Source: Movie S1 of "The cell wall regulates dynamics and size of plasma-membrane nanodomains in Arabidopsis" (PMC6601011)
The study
The authors image fluorescently tagged plasma-membrane proteins in living hypocotyl (seedling stem) epidermal cells of 5-day-old Arabidopsis thaliana, and test what the cytoskeleton and cell wall do to their organisation and movement.

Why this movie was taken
It is part of the basic description of the proteins, apparently in untreated cells. It was filmed by TIRF microscopy, which shows fluorescence at or near the cell surface. Four labelled panels: top left, p35S::paGFP-LTI6b; top right, p35S::PIP2A-paGFP (an aquaporin); bottom left, pFLS2::FLS2-GFP (a pathogen receptor); bottom right, pPIN3::PIN3-GFP (an auxin transporter). The top two use photoactivatable GFP and the 35S promoter; the bottom two use ordinary GFP and the genes' own promoters, so brightness and number of spots are not directly comparable. Grey is GFP fluorescence; magenta lines are presumably the computed tracks of single particles. The related figure shows tracks over 60 s; the movie's own timing is not stated. No clock or scale bar is visible in the frames checked.

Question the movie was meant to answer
How do labelled particles of each protein move in the plane of the membrane, and how do the four proteins compare?

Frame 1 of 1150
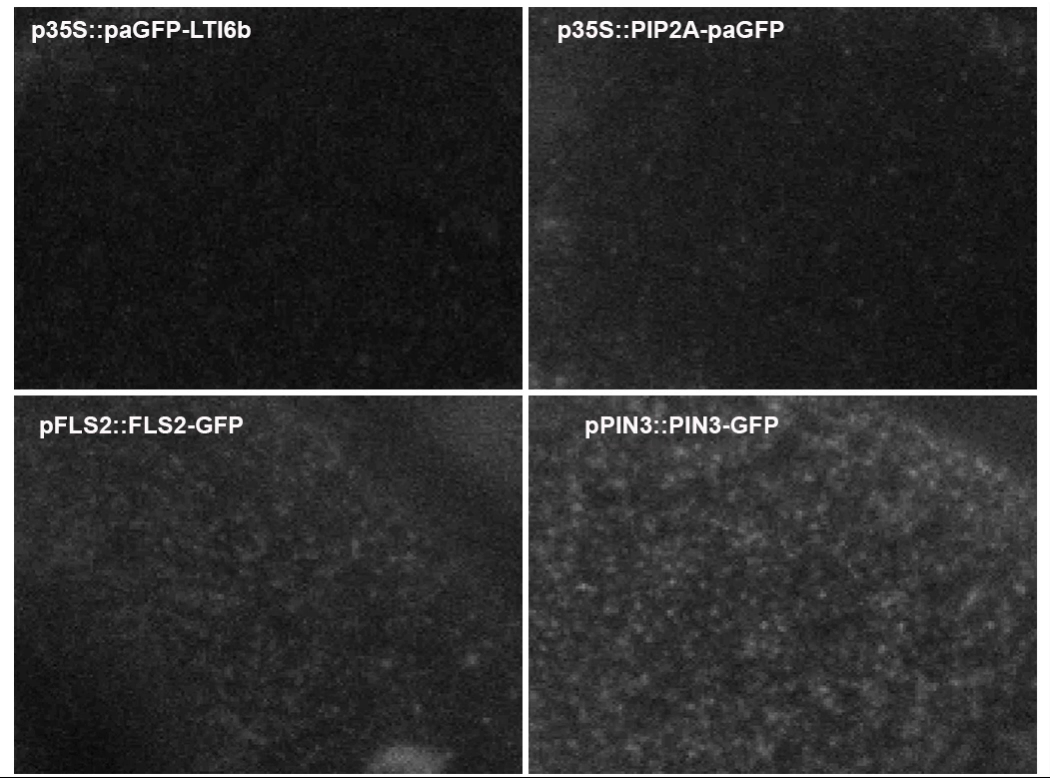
The plasma membrane of a hypocotyl epidermal cell is a fluid sheet that turgor presses against the cell wall, with cortical actin and microtubules just beneath it. Each protein could therefore be slowed by lipid crowding, by partners, or by contact with either layer. The four differ in what they expose: LTI6b is a tiny two-helix protein, PIP2A a six-helix aquaporin that forms tetramers, FLS2 a single-pass kinase whose large leucine-rich-repeat domain reaches into the wall space to bind flagellin, and PIN3 a multi-pass auxin exporter with a big cytosolic loop. Tracking particles will show whether each diffuses freely or stays confined.

At the start, PIN3 already lies in dense puncta across the cell surface, so it is unevenly distributed in the membrane; each punctum probably holds several molecules. FLS2 is patchy too, but its signal is a fine, low-contrast mottle in which only a few puncta stand clear, probably because crowded receptors overlap. PIN3 puncta fade out beyond a sloping boundary, and FLS2 is textured mainly in a diagonal band, probably where the cell surface lies close enough to the coverslip for the TIRF field. LTI6b and PIP2A show only faint, scattered spots, which probably reflects how few paGFP molecules are activated rather than scarce protein, since 35S drives strong expression. No tracks are drawn yet, and one still frame cannot reveal mobility.

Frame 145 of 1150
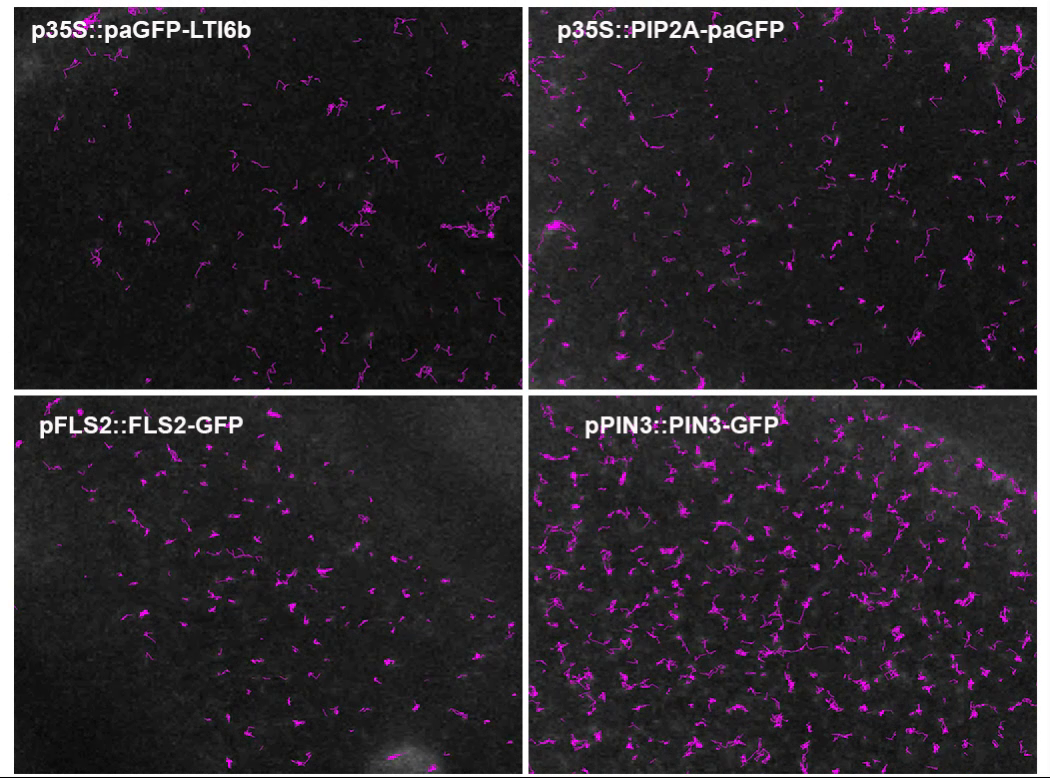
The four proteins already move differently in the plane of the membrane. As tracks accumulate, LTI6b particles leave open, jagged paths, as expected of a small protein that diffuses fairly freely, while FLS2 particles mostly leave tight knots, retracing the same small patch. The difference is mainly one of speed: over the first ten frames of growth an LTI6b track spreads about 40% further than an FLS2 one, with PIP2A and PIN3 in between, but FLS2 sites go on filling in for longer, so the finished tracks are about equally wide. PIN3 leaves many compact knots too, with some longer paths, though in such a crowded field some of these may be tracking jumps between neighbouring puncta. PIP2A looks mixed, with both short clusters and extended paths.

A knot means the particle is held locally, not that it is frozen. Slow FLS2 and fast LTI6b fit earlier photobleaching work, where about 19% of FLS2-GFP but 76-96% of GFP-LTI6b was mobile (PMC3865442). FLS2's large extracellular domain may be hindered by the wall. PIN3 exposes little outside the cell, so clustering or cytosolic partners may contribute more, although the clustering of its relative PIN2 also needs an intact wall and microtubules (PMC7984064).

PIN3 and FLS2 both dim as puncta are lost, probably through GFP bleaching rather than removal from the membrane, while the paGFP panels hold nearly steady. Track number reflects labelling and accumulation, not rising mobility.

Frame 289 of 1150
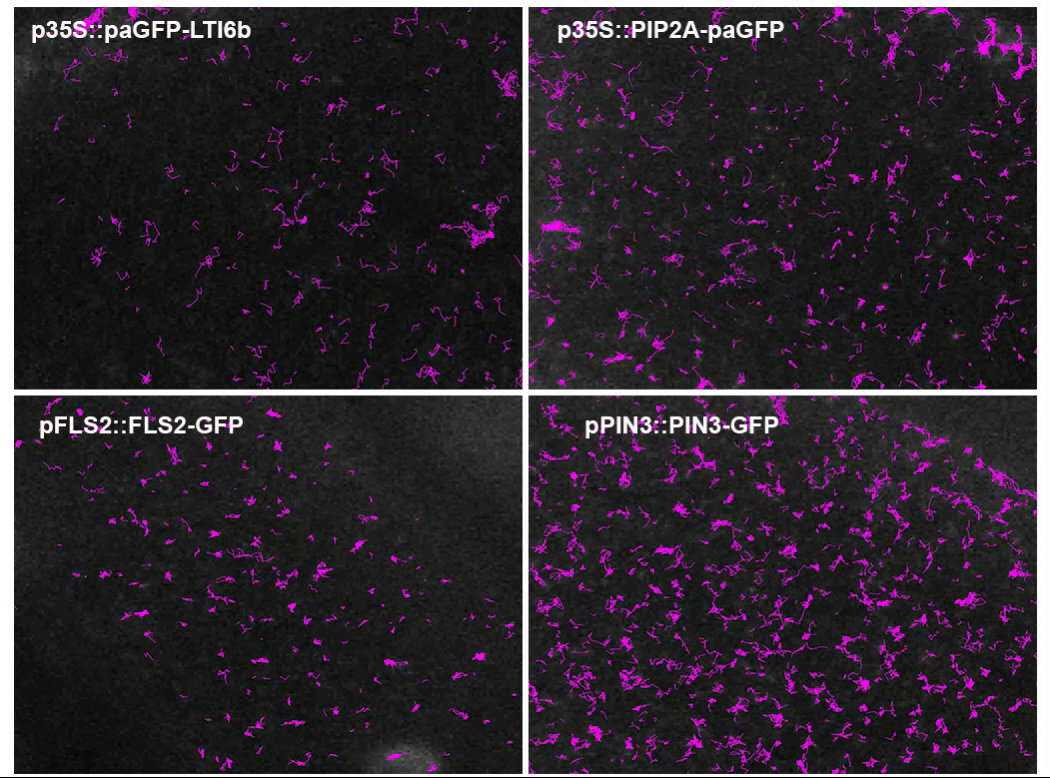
Confinement in the membrane is persisting for FLS2: many knots thicken in place with little outward spread, and newly tracked receptors at fresh sites again leave small knots. That supports particles held in small domains over a brief sampling accident. Elongated FLS2 knots share a direction, which the tracks of the other three proteins barely do here, perhaps because wall or cortical fibres guide movement. Sample drift is an unlikely cause, because the knots do not shift together over time.

LTI6b still adds open, angular paths across the cell surface, consistent with weaker confinement. It also builds a dense tangle in one area, which could be one region revisited by the same particle or several molecules activated there in turn; overlapping tracks cannot separate these. PIP2A remains mixed, gaining compact clusters and longer paths, with its densest patches near brighter areas where false links are more likely.

PIN3 tracks now nearly merge into a network and line the cell's sloping margin. This shows how much membrane has been sampled, not that PIN3 has become more mobile.

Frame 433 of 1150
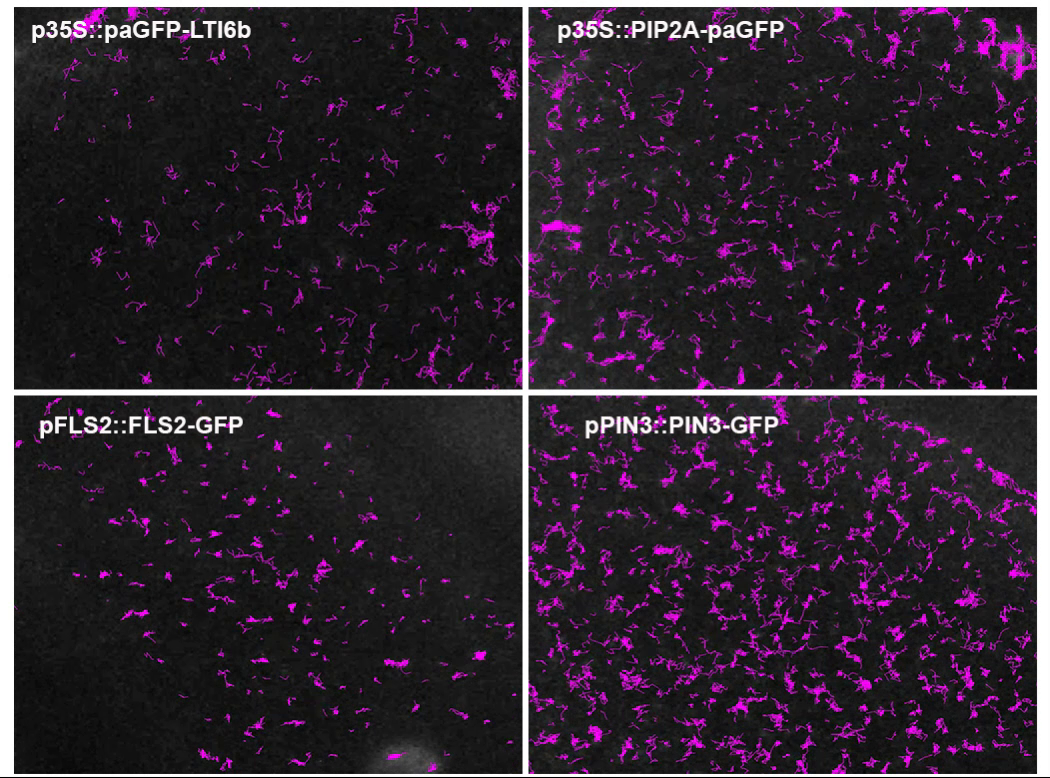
PIP2A is the protein whose sampling of the membrane widens most here. New tracks fill gaps between older ones, and faint spots still come and go, so fresh paGFP molecules are probably being activated as others bleach, though some may diffuse in. The new tracks again include both tight clusters and curved paths, and an elongated tangle begun earlier in the middle of the cell surface fills out. The aquaporin's mixed behaviour is therefore not limited to a few early particles. It could reflect free and temporarily trapped tetramers, or one population that switches between states.

FLS2 adds only a few short tracks, and its existing knots stay compact and separate. Slow lateral exchange would fit, but bleaching of an unreplenished GFP pool is the likelier reason for the lull, since few FLS2 puncta remain to be tracked. LTI6b gains a few more open paths and enlarges existing tangles, so its contrast with FLS2 holds. PIN3 mostly thickens its established network and margin, where overlap now hides individual movements.

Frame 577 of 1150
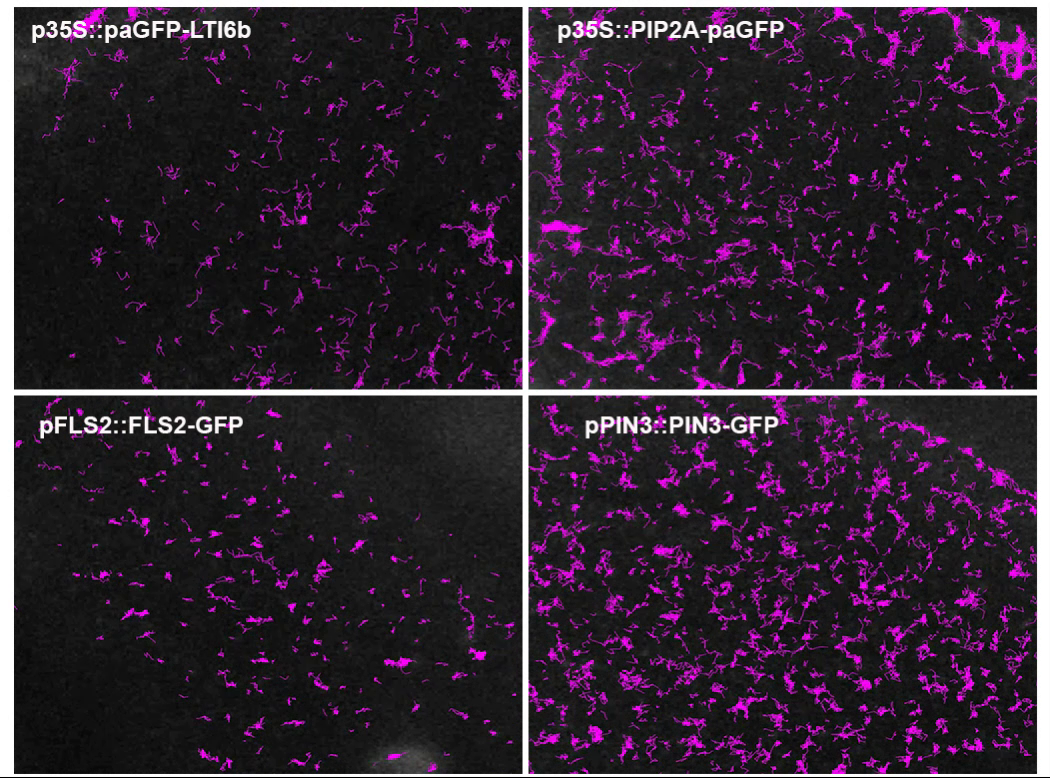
FLS2 is now carried along by an object unlike its ordinary puncta. From about a third of the way into this interval, a broad, blurred spot, roughly twice as wide as a typical FLS2 punctum, travels toward an established compact knot near the edge of the tracked area, and a new wandering chain of track builds up behind it. It covers about six knot-widths, moving steadily and then lingering. Its width and progressive path fit a vesicle, endosome or other body lying just beneath the membrane better than a receptor that has escaped its local hold. FLS2 is known to enter endosomes after flagellin binding (PMC3873229), but no ligand is reported here, so the body's identity is a guess. The chain is therefore weak evidence about movement within the membrane. Few ordinary FLS2 puncta remain, so knots that merely keep their size are stored records rather than fresh signs of confinement.

PIP2A again adds the most, including a long, looping path and a fairly straight one among continuing short clusters, so some aquaporin particles may travel well beyond a trap-sized patch. Its tracks also build into a narrow line along one side, perhaps where the membrane bends at a cell border, though crowding there makes false links likely.

LTI6b changes little, adding a few open paths. PIN3 mainly fills in its margin and network, which adds little new evidence about its mobility.

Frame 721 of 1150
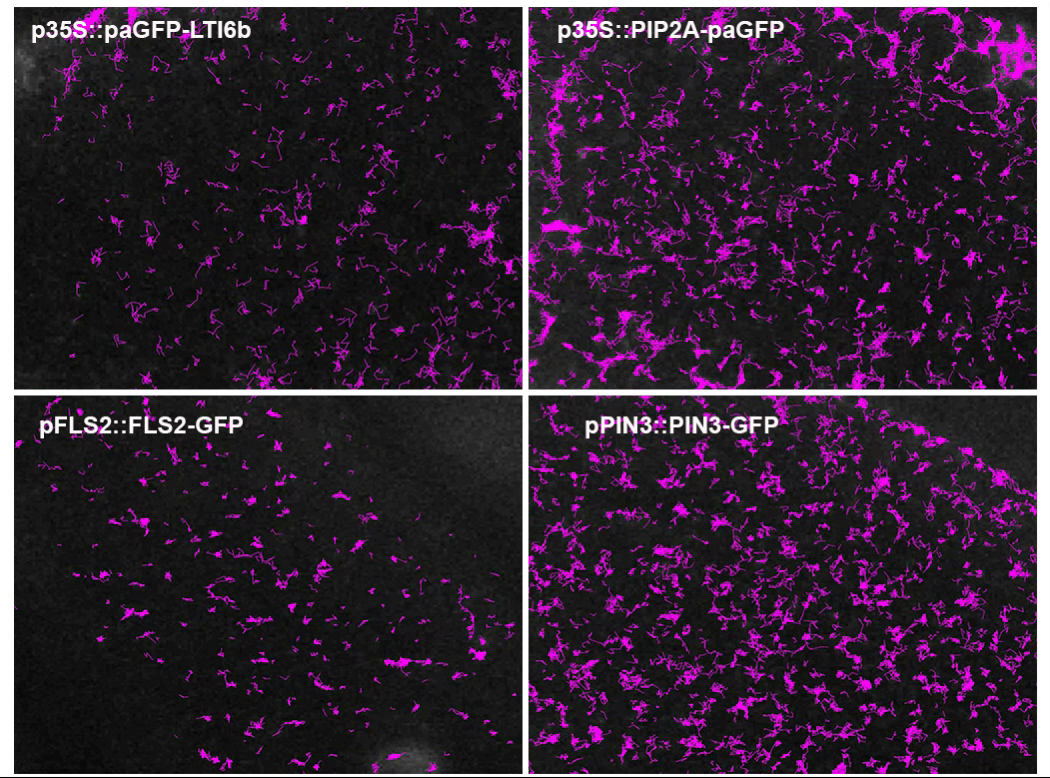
LTI6b begins to be sampled much faster. From about halfway through this interval its new tracks appear at roughly twice the earlier rate, mostly in the lower half and near the brighter corner, while detectable spots increase by about half. More paGFP molecules are probably being activated or reaching the TIRF field; the tracks stay short and open, so nothing suggests that diffusion itself has changed. One older LTI6b track becomes a loose tangle, so even this small protein can linger or revisit a region.

FLS2's clearest shift is again made by a broad spot. Early in the interval it slides out of a compact knot low in the tracked area, leaving a narrow, jagged extension about two knot-widths long, then the track changes little. The first broad spot meanwhile closes on its neighbouring knot. Both probably report bodies beneath the membrane rather than receptors slipping free. The extension does follow the direction shared by the stretched knots, so cortical fibres may guide both, but one case cannot show this. Almost all other FLS2 knots keep their size.

PIP2A continues to show both behaviours. A loose, rounded tangle already begun mid-surface fills in, suggesting wandering within, or repeated visits to, a bounded patch wider than the tight knots, while longer paths extend near the crowded upper corner, where linking is least reliable. PIN3's network adds little new.

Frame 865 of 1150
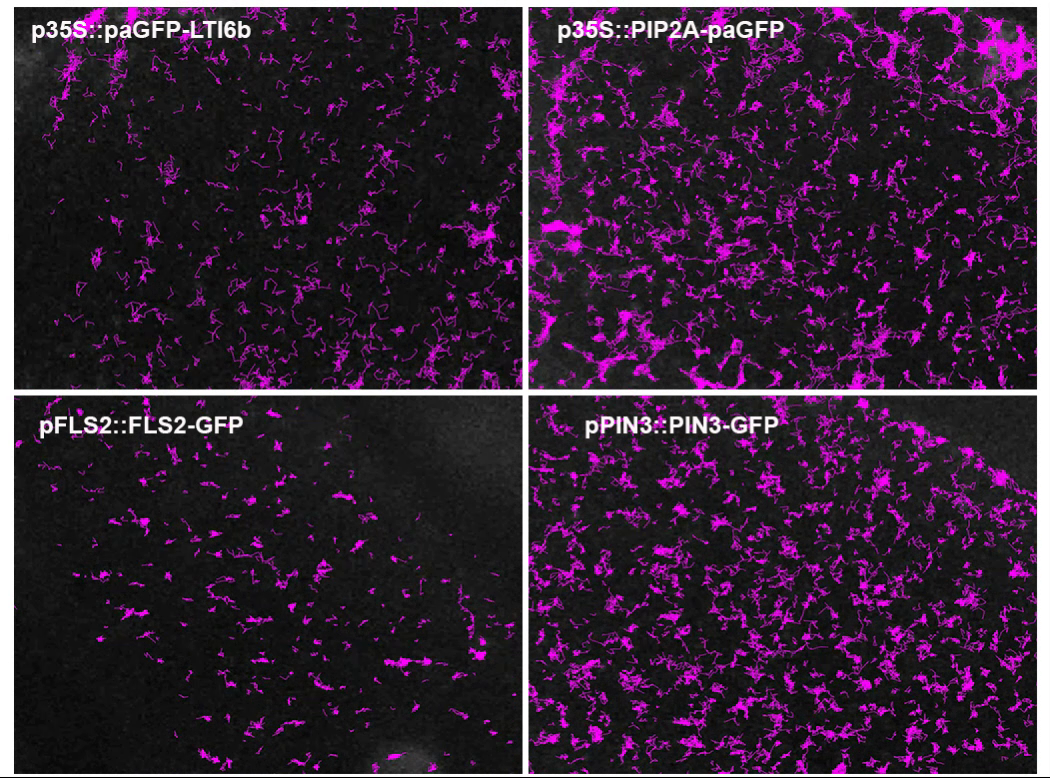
The plasma membrane now shows the clearest continued movement for LTI6b and PIP2A. LTI6b keeps its faster pace, adding many short, open, angular paths, especially across the lower half of the tracked surface, with few new tight knots. Fresh sites repeating the same pattern strengthen the case for weak confinement. The paths are probably short because single paGFP molecules soon bleach or are lost by the tracker, not because the protein stops. Its denser patch near a brighter corner also thickens, but linking is less certain there.

PIP2A makes its clearest long run so far. Late in this interval a nearly straight track enters from the edge of the lower right surface and, within about forty frames, extends several times further than most early PIP2A tracks did in that time, partly over an older, meandering path. Such a fast, straight advance suits directed transport, perhaps of a vesicle just beneath the membrane, better than diffusion, though linked neighbours could imitate it. Directed as well as Brownian and restricted motion has been described for the aquaporin PIP2;1 (PMC3865442). Elsewhere PIP2A adds compact clusters and longer paths, and one loose tangle left of mid-surface grows denser, consistent with aquaporins lingering in or revisiting a bounded area.

FLS2 barely changes, probably because few trackable particles remain. PIN3 still adds short tracks, far more slowly than at the start, mainly by thickening its crowded network.

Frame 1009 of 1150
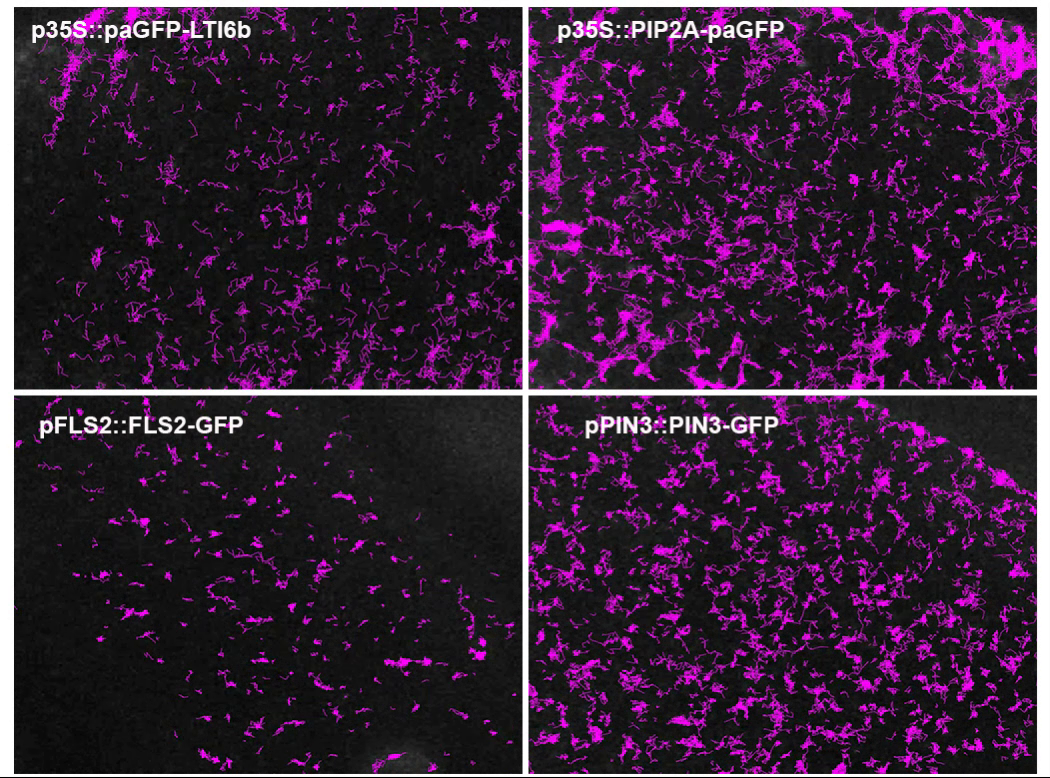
LTI6b and PIP2A are still being sampled as they move through the membrane, and neither protein changes its behaviour. LTI6b lays down more short, open paths at new sites, including a roughly straight run across mid-surface, so its weak confinement looks like a property of the whole patch rather than of a few places. Its tracks also thicken along a narrow band beside the brighter corner, perhaps where membrane curves at a cell border, though crowded spots there could be wrongly linked.

PIP2A adds compact clusters among longer paths. Early on, the straight track at the lower right extends inward and is reinforced by a second line beside it, as if particles follow a common route there, perhaps a cortical strand. Right of mid-surface, a short older track gains a tail and then a hooked upper end, making a slender, elongated trace; because its parts were laid down at different times, it need not record one aquaporin's excursion.

FLS2 adds almost nothing. PIN3 still gains short tracks at roughly a fifth of its starting rate, mostly inside its network. Ordinary GFP is probably largely bleached in both, so their mostly static tracks say little more about mobility, and the gap in new tracks between the upper and lower pairs reflects labelling rather than a difference in diffusion.

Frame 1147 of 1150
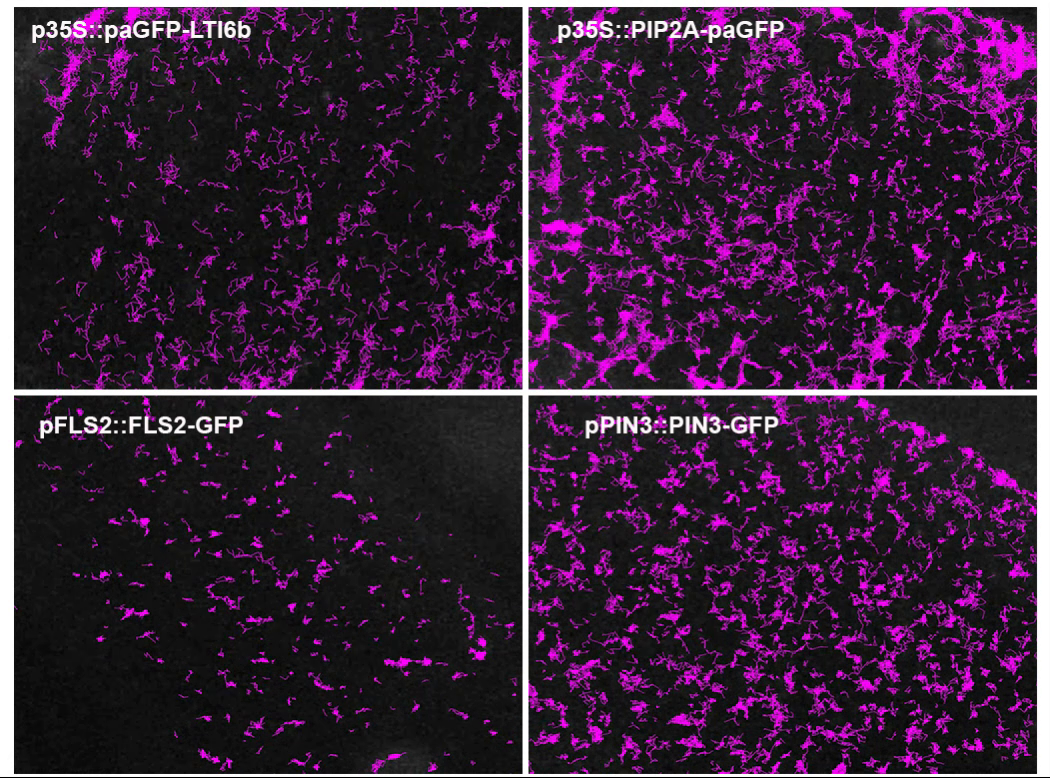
PIP2A goes on sampling its membrane without a clear new long excursion. Beside a dense patch in the lower right of its cell surface, new steps bridge several older, separate tracks during the first part of this interval, so they now join into one long, narrow trace. Because most of that trace was already there, it records particles passing through the same strip at different times, not one long run. Repeated use of a strip could mean that a membrane fold, a cortical strand or a neighbouring barrier channels the aquaporin, but chance overlap in a filling field is just as possible. Elsewhere PIP2A adds mainly compact clusters. LTI6b keeps adding open paths, mostly in the lower half, and a long curved one at lower left grows. FLS2 stays essentially unchanged, while PIN3 adds a slowing trickle within its network.

Overall, LTI6b appears least confined, PIP2A mixed and FLS2 most locally held; PIN3 forms many knots and early on spreads about as fast as PIP2A, but crowding makes its rank uncertain. Wall contact through FLS2's large extracellular domain remains a plausible cause that this comparison cannot test. Diffusion rates would need individual tracks with known timing and scale.

